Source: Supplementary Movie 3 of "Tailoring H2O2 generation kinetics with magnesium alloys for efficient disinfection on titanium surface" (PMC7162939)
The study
The authors connect titanium to magnesium alloys so that hydrogen peroxide (H2O2) forms near the titanium surface. They test H2O2 solutions and the metal systems on E. coli and on zebrafish embryos, looking at embryo shape, vessels, heart and liver.

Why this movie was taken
It is one of a set of six heart movies, an untreated control and embryos given 10, 20, 50, 100 or 200 µM H2O2. By the listed order this should be the 20 µM embryo; no label in the frames confirms the dose. The embryo is Tg(cmlc2:EGFP), in which cardiac tissue is green, filmed alive at 72 hours post-fertilization. H2O2 was applied at 6 hours post-fertilization, for 2 h according to the text. Single panel, green fluorescence on a dark background, 320 by 240 pixels, 132 frames of which about 84 are distinct. Frame interval and scale are not given, and no clock or scale bar is seen in the frames supplied.

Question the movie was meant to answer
What do the shape and beating of the heart look like in an embryo given this dose of H2O2?

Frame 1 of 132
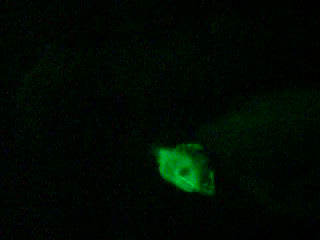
The heart of a 72 hpf zebrafish embryo is a two-chambered pump. The atrium collects blood from the sinus venosus and passes it through the atrioventricular canal to the ventricle, which ejects it into the outflow tract. In other work, pacemaker cells at the venous pole start each beat, conduction slows at the canal, and the ventricle then contracts, normally about three to four times per second at this age (171 and 229 beats per minute in untreated embryos of two studies, PMC13262856 and PMC8558220). cmlc2 drives EGFP in the cardiomyocytes of both chambers, so the signal outlines muscle; blood, endocardium and pericardium stay dark.

The embryo met H2O2 at 6 hpf, around early gastrulation and long before a heart existed, so the movie tests lasting effects of that exposure on heart building and rhythm rather than an acute response of beating muscle.

Here the myocardium is present and strongly expresses the reporter. The dense, compact chamber is probably the ventricle, and the dimmer region beside it, edged by thin bright walls, probably the thinner-walled atrium. The two lie overlapped, which suggests that looping has occurred and argues against an unlooped, string-like heart. The dark spot in the brighter chamber may be lumen or a gap between muscle layers. One frame cannot reveal beat phase, rate or pericardial oedema.

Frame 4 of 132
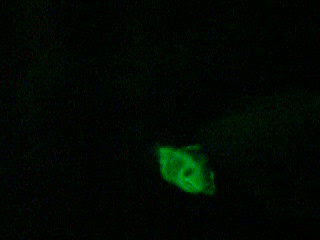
The heart is beating, and its two chambers change in an alternating way, as expected when the atrium empties into the ventricle. The wall of the probable atrium draws inward: its thin, arched edge merges with the rest of the heart and the dim region brightens, as contraction packs the reporter-filled cardiomyocytes closer together. That edge then separates again as the chamber relaxes, probably refilling from the sinus venosus.

Meanwhile the probable ventricle goes from almost evenly bright to dim-centred with brighter margins, which suggests that its wall is being stretched over incoming blood. Its outline changes little, so filling is an inference. The dark spot persists within a band of muscle through both phases, although it shifts slightly towards the atrium, so it is more likely a lasting feature carried by the muscle, perhaps the atrioventricular canal seen end-on, than a passing gap.

Excitation and contraction therefore work in this embryo, with a plausible atrium-to-ventricle sequence; without a frame interval, rate and conduction delay stay unknown.

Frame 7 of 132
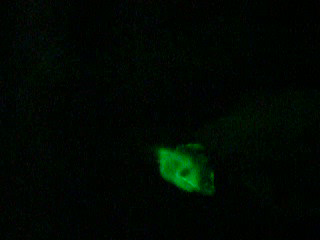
The ventricle is probably now contracting while the atrium relaxes and fills, the half of the cycle that follows atrial emptying. The ventricle's dim centre brightens towards an even signal as its cardiomyocytes shorten and the wall thickens, and its border facing the atrium draws inward. Its far wall barely moves, so the shortening shows mainly at the atrial side. Over the same frames the atrium's arched edge moves outward and the dim space inside it widens, as expected of a thin wall stretched by blood returning from the sinus venosus.

The dark spot travels with the retreating border towards the ventricle and is narrowed and oblique rather than round. It is a persistent feature carried by the muscle, and a passage squeezed during ventricular contraction would look like this, so it still fits the atrioventricular canal. In other hearts, ventricular contraction pulls this junction towards the ventricle, which helps the atrium fill, and the same may happen here. The opposed chamber changes support coordinated beating, though ejection itself cannot be seen because blood is unlabelled.

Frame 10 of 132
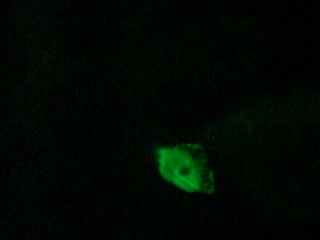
The ventricle has probably passed its peak contraction, near frame 7, and is beginning to relax while the atrium is close to full. The last dim patch in the ventricle evens out, the end of its thickening, but the border facing the atrium then moves back outward and the centre dims slightly. This starts before any new atrial stroke, so it may be early filling by relaxation; in other zebrafish embryos an early wave of filling by ventricular suction precedes the one driven by the atrium (PMC2773122). A small tilt or sliding atrial muscle could also move that border.

The atrium's outer edge has almost stopped moving, which suggests that filling is slowing. Its thin wall now looks patchy, perhaps because stretching spreads the cardiomyocytes into a thinner sheet, although compression could exaggerate this.

The dark spot becomes rounder and darker as the ventricle's border returns. An atrioventricular canal opening as the ventricle relaxes would do this, but the valve cushions lack this reporter, so a ring of muscle could look hollow even when closed. The canal is therefore possible, and the spot cannot prove that the valve opens.

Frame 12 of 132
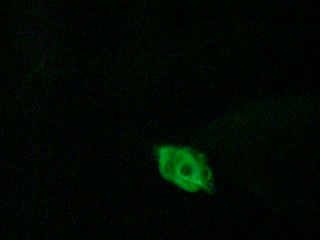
The atrium is starting a new beat, the second atrial contraction seen so far. Its thin arched wall, widely separated from the ventricle at full stretch, has drawn in against the rest of the heart, and the dark space inside has largely closed as the cardiomyocytes shorten and pack together. This takes no more than two frames. Most of the reopening after the previous contraction was just as quick, within about one frame, with only slow further filling after that, so emptying is not clearly faster than refilling.

The ventricle, which had already begun to relax, fills further at the same time: its even signal gives way to a dim patch near the far wall with brighter margins, as expected if incoming blood is stretching its muscle. The dark spot widens to its largest, gains a distinct bright rim and shifts back towards the atrium. Opening during atrial emptying strengthens the case for the atrioventricular canal, although tilt or a change of focal plane could also widen it. The repeated sequence supports preserved atrium-to-ventricle coordination, but two beats cannot establish a regular rhythm.

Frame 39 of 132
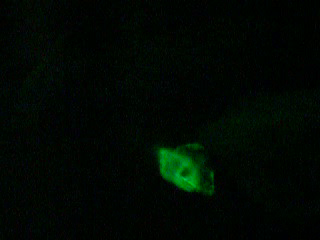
The heart keeps the same alternating pumping cycle, with no visible lasting change in chamber shape or stroke since the earlier beats. The atrium contracts three times, near frames 13, 24 and 35, and each time its arched wall closes against the heart while the ventricle develops a dim centre and the dark spot a bright rim. The atrial wall then springs outward, and the ventricle returns towards an even signal over the next few frames, consistent with ventricular contraction while the atrium refills. By frame 39 the ventricle's atrial border is drawn furthest in, so it is probably at its peak contraction.

One cycle spans about eleven frames, and no beat is missed or added in this stretch. That fits a steady pacemaker with each impulse reaching the ventricle.

The atrial wall takes a frame or two to close and reopens substantially within about one, though repeated frames blur timing. Sustained two-chamber beating argues against severe contractile failure in this embryo, but a milder H2O2 effect needs the control for comparison.

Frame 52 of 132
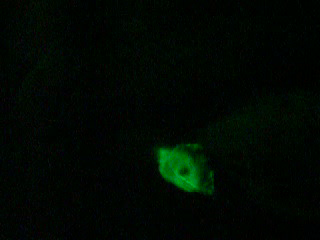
The heart completes one more pumping cycle and ends a little further on in it than at frame 39: the atrium is full again and the ventricle, most contracted near frame 50, has probably just begun to relax, since its atrial-facing border has moved back outward. The single atrial contraction seen here, near frame 45, comes about three eleven-frame cycles after the one near frame 12, so the beat is still consistent with regular pacemaking, and neither chamber shows progressive dilation.

The atrium's strokes are brief: its arched wall closes within two frames and is largely out again two frames later. The ventricle is still dim-centred at that point but already brightening, and it becomes evenly bright afterwards, while the dark spot shifts towards it. Atrial relaxation therefore seems to overlap the start of ventricular contraction, as expected if conduction is delayed at the atrioventricular canal.

The spot is dark and round when the atrium is full, widest as the atrial stroke begins near frame 44, and paler and smaller once the atrium is closed. A canal that opens early and is then narrowed would look like this, but muscle overlapping a lumen could produce the same change.

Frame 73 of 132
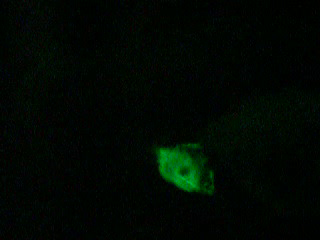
The heart keeps its alternating beat, and its working state has not visibly changed: both chambers return to the same sizes, with no sign of progressive dilation or a weakening stroke. Two more atrial contractions follow the usual order, near frames 56 and 66. In the second, the thin atrial wall is partly drawn in at frame 65 and closed at frame 66, when the ventricle is dim-centred and apparently stretched. By frame 69 the atrium has reopened, and the ventricle becomes evenly bright only later. This contraction falls about five eleven-frame cycles after the one near frame 12, which adds support for a steady pacemaker.

The ventricle was most contracted around frames 71–72, with its atrial-facing border drawn back and a dark gap beneath the atrial arch. At frame 73 that border has begun to move outward, much as at frame 52, while the atrium is still full. Some ventricular relaxation therefore probably precedes atrial contraction, with the atrium completing the filling.

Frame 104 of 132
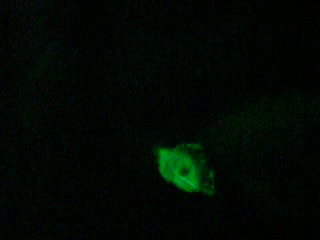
The heart keeps the same cycle, and comparable phases show no lasting change in either chamber's size or stroke. The atrium contracts near frames 77, 88 and 98. In the last of these it is still full at frame 96, partly drawn in at 97 and closed against the heart by 98–99, then largely reopened by 100. This contraction falls about three eleven-frame cycles after the one at frame 66 and eight after the one near frame 12, so the beats fit a steady pacemaker.

The ventricle's atrial-facing border moves outward between frames 93 and 96, before the atrium contracts, so some relaxation and filling probably come first. Its strong dim centre appears only as the atrium closes, so atrial contraction probably adds much of the rest. Both steps, early filling by ventricular suction and later filling by the atrium, are described in other zebrafish embryos (PMC2773122).

The ventricle then brightens as the atrium reopens, is most contracted at about frame 103, as expected of its delayed contraction, and has just begun to relax at 104.

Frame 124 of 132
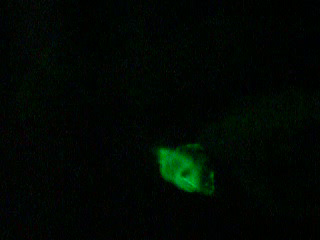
The heart is still running the same cycle, and at matching phases neither chamber has enlarged, changed shape or lost stroke. The atrium contracts near frames 109 and 119. In the second stroke it is full at frame 117, closed against the heart by 119, partly reopened at 121 and largely so by 122. That contraction comes about two cycles after the one near frame 99 and ten after the one near frame 12, so the beats average just under eleven frames and fit a steady pacemaker.

The ventricle dims only slightly until the atrium closes, then becomes clearly dim-centred. This again suggests that atrial contraction does much of its filling. The dim centre fades from 121 to 124 and the atrial-facing border is drawn furthest in at 124, so the ventricle is probably near its peak contraction now, slightly earlier in the cycle than at frame 104, where it had begun to relax.

The dark spot is round and at its widest as the atrium closes, and narrows by 121 as the ventricle begins to contract. That would suit a closing atrioventricular canal. Its rounding starts by 116–117, before the atrium closes and while the ventricle relaxes, so muscle deformation could equally explain it.

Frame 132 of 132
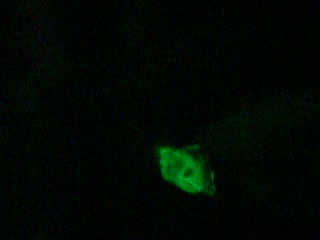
The heart completes one more atrial contraction, and the movie ends as the atrium relaxes and the ventricle probably begins to contract. The ventricle first passes its peak contraction at about frame 124; its centre is even at frames 125–127, but its atrial-facing border is already moving outward, so it is probably relaxing while the atrium is full. The atrial wall is partly drawn in at 128, when the ventricle's centre has started to dim. By 130–131 the atrium is closed and the ventricle is strongly dim-centred. At 132 the atrial wall has sprung outward, and the ventricle, though still dim-centred, is brighter in the middle with its far wall slightly drawn in, so its delayed contraction seems to start as the atrium lets go.

This contraction comes about eleven frames after the last, so the rhythm still looks steady. The dark spot again rounds before the atrium closes and narrows as it reopens, a repeatable change that still cannot separate a canal from deforming muscle.

The embryo thus has a looped-looking, two-chambered heart that beats in sequence without visible deterioration. Heart rate, ejection, oedema and subtle H2O2 effects remain unresolved without timing, other labels and the control.

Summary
The heart works as a two-stage pump. The thin-walled probable atrium contracts and seems to complete the filling of the denser probable ventricle, which then contracts while the atrium refills. EGFP made under the cmlc2 promoter shows the cardiomyocytes in both chambers, so blood flow is inferred. The atrium contracts 13 times, near frames 3, 13, 24, 35, 46, 56, 67, 77, 88, 99, 109, 120 and 131. Intervals of 10–11 frames, with no pause or extra beat, fit a steady pacemaker. The atrium stays drawn in for about two to three frames per cycle and extended for most of the rest. The ventricle is most dim-centred while the atrium is closed, starts to brighten as the atrium reopens (frame 132), is most contracted nearly half a cycle after the atrial stroke (frames 7, 39, 103, 124) and is already relaxing before the next one (frames 10, 52, 104). Neither the atrial stroke nor the ventricle's range of movement shows a lasting change. Real times are unknown.

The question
The movie answers partly. This embryo, probably the 20 µM one, has a compact heart with two overlapping chambers, so it looks looped rather than string-like (frames 1, 10). It beats regularly, with the atrium leading the ventricle (frames 97–104 and 128–132), and every complete cycle shows one ventricular retreat for each atrial stroke, which fits one-to-one conduction. No arrest, dropped beat or progressive dilation is visible.

Its beat is slower per frame than in the first movie of the set, listed as the untreated control: about 10.5 frames per cycle against 7.4, roughly 30% fewer beats if both were filmed and saved at the same rate. Their matching pattern of repeated frames suggests the same conversion but does not prove the same speed. The movie listed as 10 µM (7.3 frames) matches the control and the one listed as 200 µM (9.2 frames) is less slow than this embryo, so the four do not follow dose. With one embryo per dose, temperature, anaesthesia and individual variation are as likely as H2O2. Rate in beats per minute, ejection and pericardial oedema cannot be judged.

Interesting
The dark spot within the ventricular muscle changes shape every cycle: it rounds as the ventricle relaxes, is widest as the atrial stroke begins, and narrows to an oblique slit during ventricular contraction. A similar spot with the same shape cycle lies between the two chambers in the movie listed as 200 µM, so it is probably part of the heart's anatomy, most likely the atrioventricular canal seen end-on. My confidence is moderate, since overlapping muscle layers could also deform this way. Light-sheet imaging with an endocardial reporter such as kdrl:mCherry would separate these.

The ventricle's far wall moves little, drawing in slightly only early in contraction, and shortening shows mainly at the atrial border. A projection along the chamber's axis is as likely as weak regional contraction. Gated three-dimensional imaging and ejection fraction, compared with controls, would test it.

The atrium springs back within a frame or two, as the ventricle starts to contract, and then stays extended. Venous return, elastic wall recoil and the descending ventricular border may all help refill it. Later the ventricle relaxes before the atrium contracts, so its filling probably has an early passive and a later atrial part, as described in other zebrafish embryos (PMC2773122). High-speed imaging with labelled red blood cells (gata1:dsRed), together with calcium or voltage mapping, would time filling and conduction.

